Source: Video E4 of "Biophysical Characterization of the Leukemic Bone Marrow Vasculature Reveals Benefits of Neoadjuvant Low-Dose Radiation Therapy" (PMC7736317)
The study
The authors use multiphoton microscopy of the skull bone marrow in live, anaesthetised mice, with a two-compartment (blood and tissue) model, to measure marrow vessel function and tracer transport in B-cell acute lymphoblastic leukemia (ALL) and after low-dose radiation.

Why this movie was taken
It is one of a set of time-lapses comparing dextran kinetics between mice. The label reads "ALL 8%", matching a C57BL/6J mouse injected with GFP+ BCR-ABL ALL cells, with 8% leukemic engraftment in the femoral marrow. 150-kDa TRITC dextran was given through an intravenous catheter during imaging. Grey/white is presumably dextran fluorescence and blue presumably second harmonic signal from bone collagen; the file gives no colour key. A GFP channel is not evident. Single panel; printed clock (apparently h:min:s) from -25 s to 49 min 40 s, zero presumably near injection. Scale bar 100 µm.

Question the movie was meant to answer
How does the dextran signal in the marrow change over time, and where?

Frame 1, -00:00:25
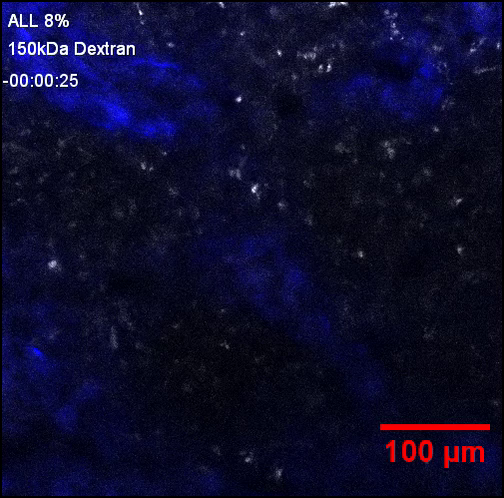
This is the marrow of the living skull, where blood-forming cells pack the spaces between bone and blood drains through sinusoids, wide thin-walled vessels lined by a single, often fenestrated endothelium. In marrow generally, that lining lets cells and plasma proteins cross far more readily than most capillaries do. Here about 8% of the femoral marrow is B-ALL, an early-to-moderate burden; the skull's own burden is not given, and no leukemic cells can be identified in this view. The coming 150-kDa dextran, roughly the mass of an antibody, should first mark perfused plasma, then report how fast macromolecules cross the vessel wall and accumulate in the tissue, which depends on flow, permeability and vessel surface area.

At 25 s before zero the plasma apparently carries no tracer: no vessel outline stands out, and the marrow between the bone is nearly dark. Collagen second harmonic, presumably, marks bone as patches and a faint oblique band bordering the marrow spaces. The scattered cell-sized or smaller bright spots predate the dextran, so they are probably autofluorescent macrophages or granulocytes, though label left from an earlier injection can't be excluded. They set the background against which later extravascular signal must be judged, since spots already present cannot count as leakage.

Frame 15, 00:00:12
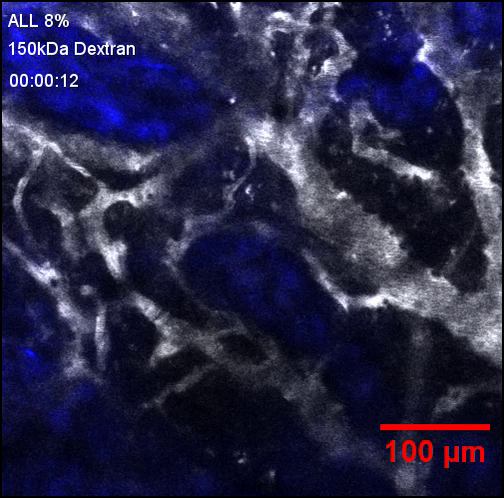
Blood has carried the dextran into the marrow, filling a connected vessel network between one image and the next. The image shown at clock zero is the same one shown at -25 s, so arrival is firmly bracketed only within the 37 s before this view; if zero marks the injection, it took 12 s or less. Either way, that speed fits convection by flowing blood; diffusion of so large a molecule could not cover these distances so quickly. The order of filling is not resolved, so arteries and veins cannot be told apart by arrival time.

Narrow branches about 10 µm across join irregular channels tens of micrometres wide, probably sinusoids and collecting venules, several of them running along bone. Their mottled, streaky lumens probably reflect red cells, which exclude dextran, and perhaps incomplete mixing.

Between vessels, the marrow cords stay mostly dark with sharp borders, so most tracer is still in plasma and perfusion has far outpaced leakage. Hazier signal near the upper bone could be vessels slightly out of focus or early escape; one time point cannot separate them.

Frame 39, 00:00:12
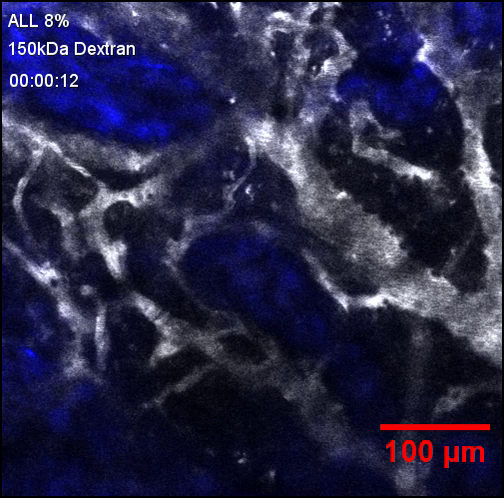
No biological time passes here: the clock stays at 12 s and the same image is held, so the unchanged vessels and dark cords are not evidence that the endothelium retains dextran. Flow, leakage and clearance can only be judged once the clock advances.

The held moment does add one hint about flow. The narrow branch below the upper bone carries oblique dark and bright stripes within its lumen, as expected if red cells, which exclude dextran, move through plasma while the laser scans line by line. That vessel is therefore probably carrying flowing blood, though a single image gives neither its speed nor its direction. Small dark spots in the wider junction nearby could be blood cells or tissue indenting the lumen; nothing identifies them as leukemic. This early, mostly intravascular pattern is a useful reference for later tracer entry into the cords.

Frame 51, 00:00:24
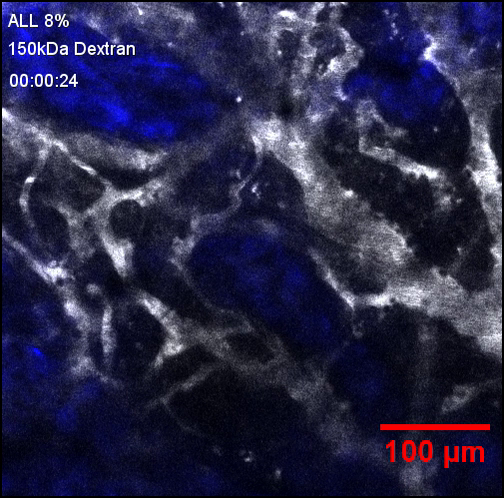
The marrow vessels still hold nearly all of the visible dextran: 12 s on, the same channels are filled with no clear overall rise, and most cords between them remain dark with sharp edges. In mice, blood generally circulates in roughly ten seconds or less, so the tracer is probably already mixing through the plasma. Net escape across the sinusoidal wall is still too small to see. For a two-compartment model, this early signal mainly reports the perfused plasma volume.

The bright and dark segments inside the narrow branches have rearranged, notably in the one descending from the upper bone, which supports red cells moving through labelled plasma.

Small bright patches have appeared in the cord just beyond the end of a short vessel. They could be a continuing vessel, tracer-marked cells or a local leak, but bone and vessels shifted together by about 5 µm, so a small change in focal plane could also reveal them. Persistence and spread would favour leakage.

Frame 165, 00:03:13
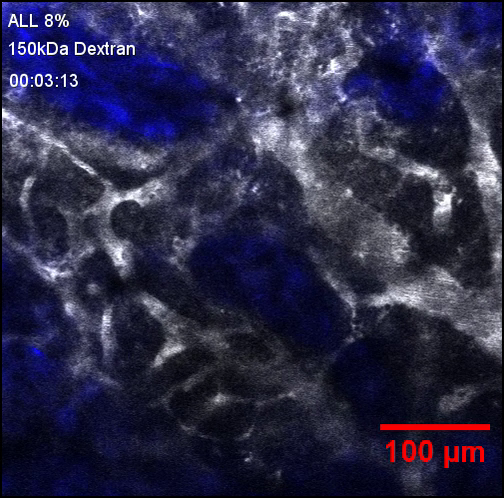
Dextran is now probably crossing the sinusoidal wall and spreading between marrow cells. The cord between the wide channel and the short vessel has hazed over steadily since 24 s, gaining about half again in signal while the channel itself dims slightly, and its border with the channel has blurred. The interior of the bone shows no such gain, so scattered light from the vessels is an unlikely cause. Near the upper bone, signal forms a mesh around dark, cell-sized gaps, as expected if tracer fills the interstitium while intact cells exclude it. Entry is uneven: the cords flanking the short vessel also gain signal but remain much darker, so local permeability or tissue access probably differs.

The patches beyond the short vessel became a bright, sharp-sided segment within about a minute and kept brightening without spreading, which favours a continuing vessel that fills late and slowly over the local leak considered earlier.

Focus drift probably contributes elsewhere: the narrow branch from the upper bone has faded, while thin branches in a lower cord emerged first blurred and then sharp. Slow filling could also explain those branches. Fading therefore does not prove lost perfusion, nor do the new branches prove vessel growth, which would take far longer.

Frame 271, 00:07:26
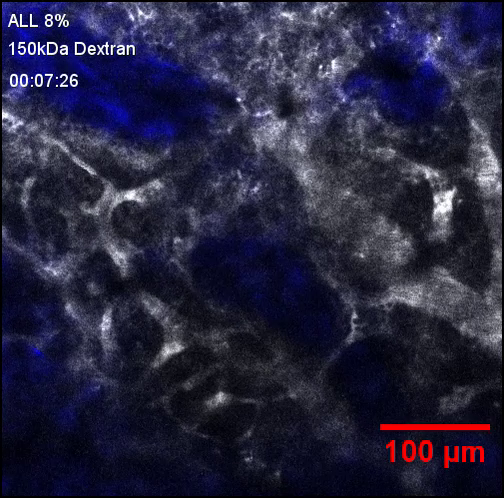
The marrow plasma and the cords are drawing closer in dextran signal, as expected if tracer keeps crossing the sinusoidal wall, but slowly. The wide channel dims by about 17% from 3.2 to 7.4 min, yet bone second harmonic fades by about the same fraction, and collagen does not clear. Plasma tracer has therefore probably changed little, and falling excitation or detection explains most of the dimming. Against that loss, the hazy cord beside the channel holds its brightness, which implies a continuing net gain of tracer; its border with the channel is now hard to trace. In mice, dextran this large is also too big for ready renal filtration and usually circulates for much longer.

The cords flanking the bright short segment gain a little relative to bone too, but stay much darker, so access is still uneven. The round cord enclosed by the vessel junction looks mottled, with a softer outline.

The short segment stays sharp and bright without a spreading halo, again favouring a vessel lumen. The beaded line between two bone areas has become more continuous, perhaps a thin vessel or perivascular space entering focus. The mesh around dark gaps persists, consistent with tracer held between cells.

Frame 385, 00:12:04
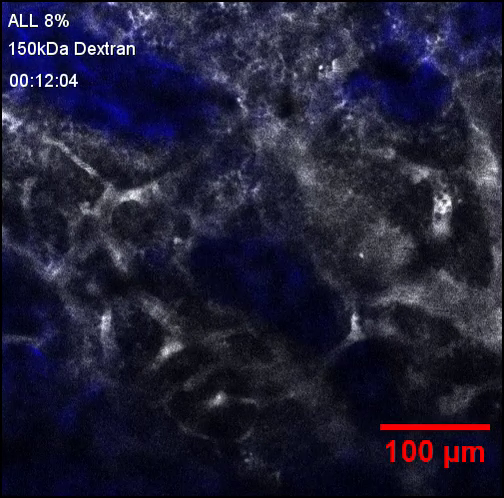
The marrow is approaching a balance of dextran between plasma and the hazier cords. The wide channel keeps dimming from 7.4 to 12 min, but bone second harmonic falls nearly as much, about 14% against 17%, so this is mostly optical loss and not evidence of plasma clearance. Relative to bone, the hazy cord beside the channel reaches its highest signal near 9 min and then levels off, so net entry there has probably almost stopped. The darker cord between the short vessel and the nearby bone is still gaining relative to bone, so tissue access differs in speed as well as extent. Focus shifts a little: a thin branch appears at the marrow edge and the line between the two bones shortens.

The bright short segment dims near 8 min as round dark gaps about 5–8 µm across become clear in it. From about 9.6 min they keep nearly the same positions through 12 min, as expected of cells excluding dextran while arrested or adhering in slow or stalled plasma. Freely flowing cells would be replaced within seconds. Trapped plasma might also explain why this segment stays bright. White cells, red cells or leukemic cells are all possible; without a visible GFP signal they cannot be identified.

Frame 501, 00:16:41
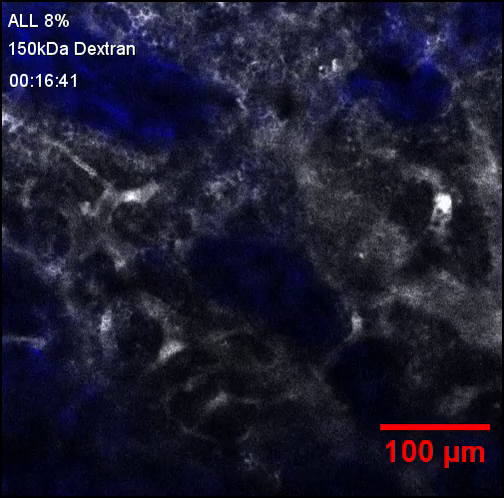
Blood cells in the short bright vessel have probably shifted after minutes of near-arrest. Their dark gaps hold similar positions until about 13.7 min, rearrange by 14.3 min as the lumen dims, and by 15.1 min the upper end is almost uniformly bright. Gaps now lie mainly in the dimmer lower part. This suggests intermittent flow, with cells collecting at one end and cell-poor plasma at the other, though cells leaving the focal plane could look similar. One arm of the vessel junction, nearly 300 µm away, dims and then brightens at the same moments, while most of the marrow between them hardly changes. That suggests a brief change in pressure or flow reaching more than one vessel, though coincidence or a small tilt cannot be excluded.

Plasma with few cells looks brighter because no red cells displace the dextran, so the earlier trapped-plasma idea is not the only explanation for this brightness.

Elsewhere, the wide channel dims only slightly more than bone, and its neighbouring cord does not brighten, so neither clear plasma loss nor further net entry is evident there. The cords flanking the bright vessel stay much darker, without a spreading halo.

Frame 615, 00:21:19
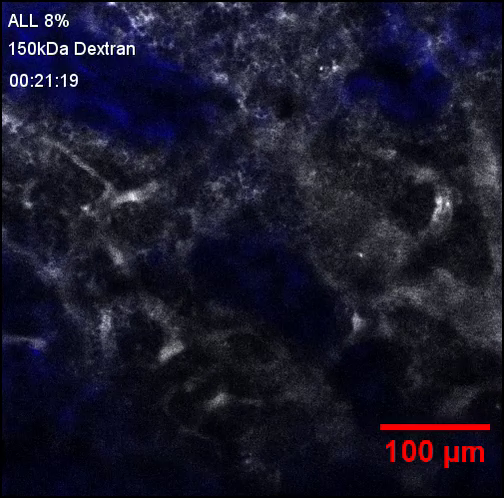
Flow has probably resumed in the short bright vessel. Its dark gaps fade by 18.9 min, leaving a nearly uniform bright lumen, as if cells moved on and cell-poor plasma remained. Between 19.7 and 20.5 min the brightness drops abruptly, and by 21.3 min the lumen carries fine lengthwise streaks and continues as a curved tail toward the wide channel. Incoming blood, with red cells excluding dextran, would wash out the bright plasma and leave this dimmer, streaked lumen.

The loss is too sudden and local for body-wide clearance, and no bright halo enters the flanking dark cords, so bulk leakage is unlikely. Neighbouring structures change much less, which argues against focus alone, though a small tilt of this vessel could contribute. Whether the plasma was bright because it was trapped, cell-poor or both remains open.

Elsewhere, the vessel junction and nearby cords dim slightly without new tissue accumulation. Bone signal weakens a little too, so slow plasma clearance remains unproven.

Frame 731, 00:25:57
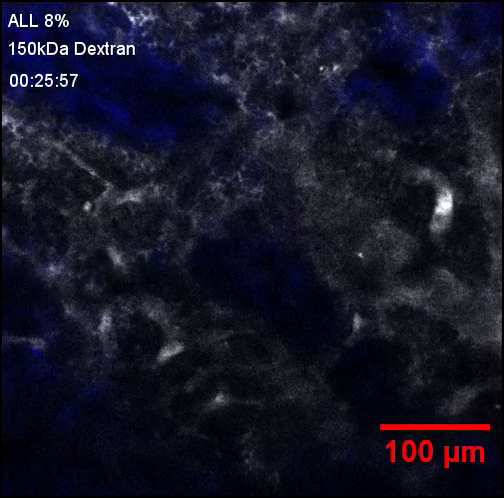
Flow in the short bright vessel has probably slowed again, letting red cells settle or leave and cell-poor plasma collect. Its streaked lumen is replaced by brighter signal with a few dark gaps by 22.7 min, and is strongly bright by 24.3 min, with the upper part brightest. The curved tail toward the wide channel fades over the same minutes, as if this outlet lost flow or left focus.

This reversal supports intermittent flow and shifts the earlier question: if incoming blood did flush the lumen near 20.5 min, the new brightness comes from plasma still circulating, so few cells explain it better than trapped early tracer. A vessel tilting in and out of focus remains an alternative. The flanking cords, which gained faint signal earlier, gain no more as this lumen brightens, so no new leak opens here.

Elsewhere, the wide channel and the vessel segment below the upper bone dim while the mesh around cell-sized gaps persists. Bone signal also weakens, so falling vessel brightness cannot be read as clearance alone.

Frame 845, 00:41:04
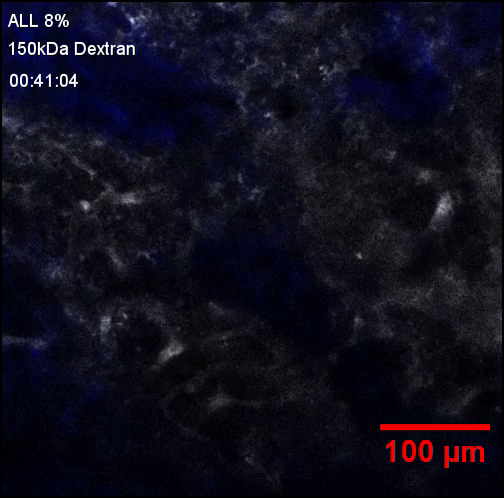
Marrow plasma is now probably losing dextran while the tissue largely keeps what it gained. From 26 to 41 min the wide channel dims steadily, by about 36%, whereas bone second harmonic falls by about 22%, so optical loss alone no longer accounts for the vessel's decline. The hazy cord beside it falls only about as much as bone. That narrowing difference fits slow removal of tracer from circulation with delayed return or drainage from tissue, although a focal change specific to the vessel could contribute. No cord gains signal, so new net entry is not evident.

The short bright vessel probably still has unsteady flow: its lumen dims by about a third between 27 and 28.1 min, becoming mottled, brightens again to a peak near 34.6 min, then fades. Red cells entering and leaving would fit, but focal movement could too, and images only about a minute apart cannot follow the flow. Its flanking cords gain nothing further.

A compact spot within the wide channel's outline, present before injection, is now more than twice as bright relative to bone as it was then, while several other early spots have only kept pace with bone. Slow dextran uptake by a phagocyte or endothelial cell would fit; a shift into focus could mimic it.

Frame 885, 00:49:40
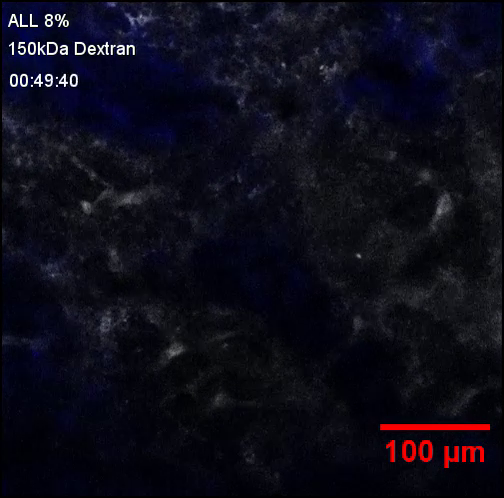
The marrow vessels and tissue are in a slow phase, with little net dextran exchange visible. From 41 to 49.7 min the wide channel and the hazy cord both dim gradually by about a fifth and the mesh between cells by about a tenth, while bone collagen signal falls by about a tenth. Vessel and cord thus keep a similar ratio, as expected if tracer in plasma and tissue is falling together, with part of the loss optical. No sudden late clearance occurs.

Below the upper bone, the thin branch, its fork and the adjoining bright segment remain, while a short segment beneath them fades. Uneven fading suits a shifting focal plane better than vessel closure or tracer loss.

The short bright vessel shows no clear new filling or flushing, and its flanking cords remain the darker part of the marrow. Over nearly 50 min, then, visible tracer entry was early and patchy: fast in some cords, faint and slower in others, without continued build-up later. Similar vessel and tissue brightness in places could reflect near-balance between entry and return, but brightness alone cannot establish equal concentrations.

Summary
Marrow sinusoids carry plasma past a thin, often fenestrated endothelium, so a large tracer first marks perfusion and then reports wall crossing. Before injection (-25 s), only scattered, probably autofluorescent spots stood out. By 12 s, blood flow had filled a connected vessel network, and at 24 s most cords between vessels were still dark. From 24 s to 3 min, dextran probably crossed the wall: the cord beside the wide channel hazed over, a mesh outlined cell-sized gaps near the upper bone, and darker cords gained faintly. Bone collagen signal fell smoothly by about two thirds over the movie, as it also does in the companion control, so much of the dimming is optical. Relative to bone, vessel signal held until about 12 min and had fallen by roughly 40% at the end; the hazy cord peaked near 9 min and fell less. One short vessel filled late and changed repeatedly between about 8 and 35 min, probably through unsteady flow. There was no sudden late loss.

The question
Dextran signal rose first in vessels (-25 s against 12 and 24 s), then within minutes in the cords, strongly beside the wide channel and near the upper bone (3:13, 7:26). Cords flanking the short bright vessel stayed the darkest but still about doubled relative to bone by 9 to 15 min, while signal inside bone did not, so entry was uneven, not absent. Raw brightness then declined everywhere (12:04 to 49:40); after allowing for bone, plasma loss is probable, mainly later, and tissue largely retained its tracer. True concentrations and clearance rates are not measurable here, because depth, focus and display scaling are uncontrolled. One mouse cannot show what leukemia changes.

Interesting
First, the short vessel held dark, cell-sized gaps in place from about 9.6 to 13.7 min, then became bright, streaked (21:19) and bright again. At 14 to 15 min a junction arm nearly 300 µm away dimmed and brightened with it. This could mean arrested cells and intermittent flow, with cell-poor plasma at times and a shared pressure change. I am moderately sure; focus could mimic it. Fast line scans with labelled red cells, white cells and GFP+ ALL cells would test it.

Second, strongly and weakly hazed cords lie within the same marrow. Wall permeability, cell packing or local drainage could differ. I am fairly sure of the pattern, not the cause. Z-stacks with smaller dextrans and endothelial labels, mapped against ALL cells, could separate these.

Third, a compact spot about 5 µm wide within the wide channel's outline is there at -25 s and at nearly the same place at 49:40. Relative to bone it becomes two to three times brighter, while several other early spots stay constant. It could be part of a sinusoid-wall macrophage or endothelial cell slowly taking up dextran. The persistence is fairly certain; uptake is a guess, since focus could add to the rise. A macrophage reporter, spectral imaging and z-stacks would test it.

